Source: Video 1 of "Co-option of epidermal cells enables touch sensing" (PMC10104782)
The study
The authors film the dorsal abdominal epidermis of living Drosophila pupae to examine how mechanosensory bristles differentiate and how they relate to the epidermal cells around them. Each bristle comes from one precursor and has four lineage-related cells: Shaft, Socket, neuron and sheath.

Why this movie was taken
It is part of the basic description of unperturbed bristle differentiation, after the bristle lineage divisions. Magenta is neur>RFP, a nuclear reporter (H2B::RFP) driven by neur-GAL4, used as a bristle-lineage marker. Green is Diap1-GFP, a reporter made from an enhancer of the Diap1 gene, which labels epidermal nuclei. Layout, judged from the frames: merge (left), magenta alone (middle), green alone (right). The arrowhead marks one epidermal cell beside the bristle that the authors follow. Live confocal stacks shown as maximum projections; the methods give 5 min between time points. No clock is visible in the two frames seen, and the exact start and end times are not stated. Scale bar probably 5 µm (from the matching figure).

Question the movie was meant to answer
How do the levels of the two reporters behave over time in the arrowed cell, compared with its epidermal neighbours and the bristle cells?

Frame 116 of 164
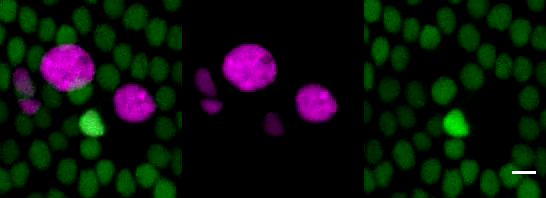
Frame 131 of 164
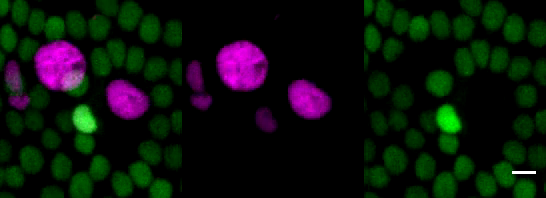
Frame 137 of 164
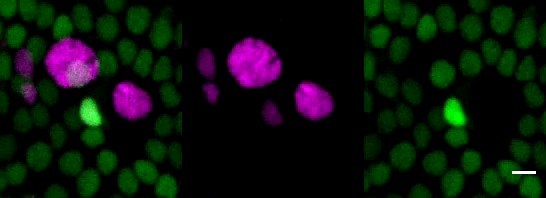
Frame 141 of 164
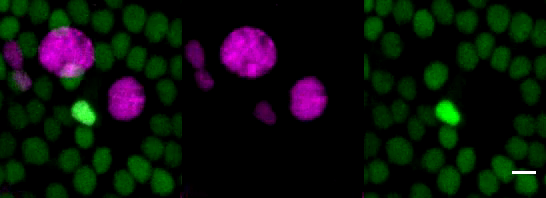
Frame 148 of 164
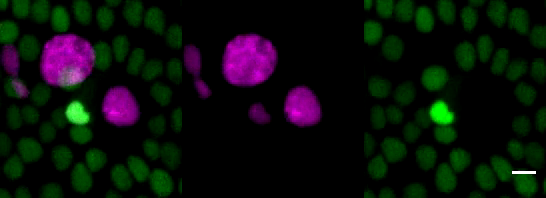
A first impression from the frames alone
Faint Diap1-GFP haze joins the arrowed nucleus and extends along the bristle cells. Seen: a dim haze, clearest at 137-159, runs from the arrowed nucleus into the gap between the large bristle nuclei and along the edge of the nucleus-poor zone; it is not obvious on the zone's far side. It strengthens over time. An epidermal nucleus between the large nuclei retreated early in the interval ending at 131 (earlier notes), so the haze becomes clear in recently vacated space. Inference: non-nuclear GFP reveals the cell body extending along Shaft or Socket, an early step of the later ring-shaped wrapping. Optical blur from a very bright nucleus is the main alternative.

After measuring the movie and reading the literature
Leaked nuclear glow outlines the touch-helper cell's body
As one skin cell beside a filmed fly bristle becomes its helper cell, a faint green glow appears next to its bright nucleus and fills part of the gap between the two large bristle nuclei; the paper's still images show that this is the cell's own body, and growth of that body is not shown.

The decisive test, a membrane marker in the same cell over the same hours, cannot be run on this movie. What follows is one filmed F-Cell read against the paper's stills.

A single epidermal cell beside each bristle, the F-Cell, raises Diap1-GFP in the pupa and later wraps the Socket cell. The first reader saw a faint haze joining its nucleus to the gap between the two large bristle nuclei and suggested that the cell was extending.

The haze is real. With gain it is a wedge between Shaft and Socket with a straight edge on the nucleus-free zone. Away from nuclei it rises from about 0 before frame 95 to about 12 of 255 near the nucleus and 7-9 further out. The far gap exceeds the far Socket side in 50 of 50 frames from 106 on, while other interspaces stay at 0.7-1.5. Blur or a display change would not do this. Onset is near 102-109, earlier than stated.

Its identity comes from the figures. Fig. 4a at 50 hAPF shows the same dim green filling a fan-shaped cell joined to the bright nucleus. Figs 3c, 3f and ED 2b show fainter versions. A second reporter fills a body in this gap in 4 of 4 panels from 52 to 58 hAPF (ED 5c). In the one zoomed example without an F-Cell, Fig. 3d, it is absent. Video 2 repeats it weakly: the gap rises from 5.2 to 8.5 as the Socket side falls, but it exceeds ordinary epidermal spaces in only 9 of 22 late frames.

Extension is not shown. From frame 106 the far/near ratio has no trend (rho -0.14), and Egfr::GFP already marks a patch bordering the Socket at 42-44 hAPF in 3 of 3 bristles, although the movie's clock is not known well enough to order these. The authors describe epidermal-like shape at 50 hAPF and the crescent at 58-62. I therefore favour a body already there becoming visible, at about 65%.

Some results go against that. The near part leads the far part by 3-13 frames. Haze and nuclear brightness rise together, but their frame-to-frame changes do not agree (rho -0.31 and -0.11). Clipped black and late saturation prevent a ratio test. Reporter level, leakage, thickness and spreading remain untested as causes.

Verdict: a true observation, most likely leaked nuclear reporter in the F-Cell body, displayed in the paper without comment in the passages read. It is of little novelty.

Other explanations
1. The cell newly extends along Shaft/Socket, an early wrapping step (the reader's inference), about 25%. For: near leads far at 4 of 4 thresholds (5, 13, 3, 9 frames), though a uniformly brightening, distance-graded signal gives the same order; nuclear brightness changes do not explain the frame-to-frame haze. Against: no trend in far/near ratio in 50 frames; the crescent-to-ring change is reported at 58-68 hAPF. Clipping prevents exclusion.
2. Optical blur of the bright nucleus, under 3%: cannot explain far gap above far Socket side in 50 of 50 frames, though it may add to the near band.
3. Global background or display change, under 2%: other interspaces stay 0.7-1.5.
4. GFP in the Shaft or Socket cell itself, under 3%: the Socket zone stays black and the Shaft outline is not filled.
5. Unmasking by a retreating epidermal nucleus, minor: usable gap pixels do not grow with the haze (near band 103 falling to 58 then 90; far 195-237), but local rearrangement is not excluded.

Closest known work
PMC10104782 (opened; source paper), the nearest known: same cell, reporter and body in Figs 3a, 3c, 3f, 4a and ED 5c. What is left: only the gradual appearance of the haze in Video 1, which the passages read do not describe.
PMC2409322 (abdominal bristle development and neuron position) and PMC6450671 (epidermal ensheathment of nociceptive neurites): search results only, not opened; different questions. Other searches: checks.

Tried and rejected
First tracking run drifted and was discarded; the second was checked by overlay. Twelve-sector means were contaminated by adjacent nuclei. A haze/nucleus ratio test was rejected: black is clipped and the nucleus saturates. The differenced correlation went against a simple link of haze to nuclear brightness; saturation weakens it but does not turn it into support. Frame-to-hAPF conversion was dropped: no clock, and the 5 min interval and Fig. 2a time range were not reconciled, so the 42-44 hAPF images cannot be placed firmly before haze onset.

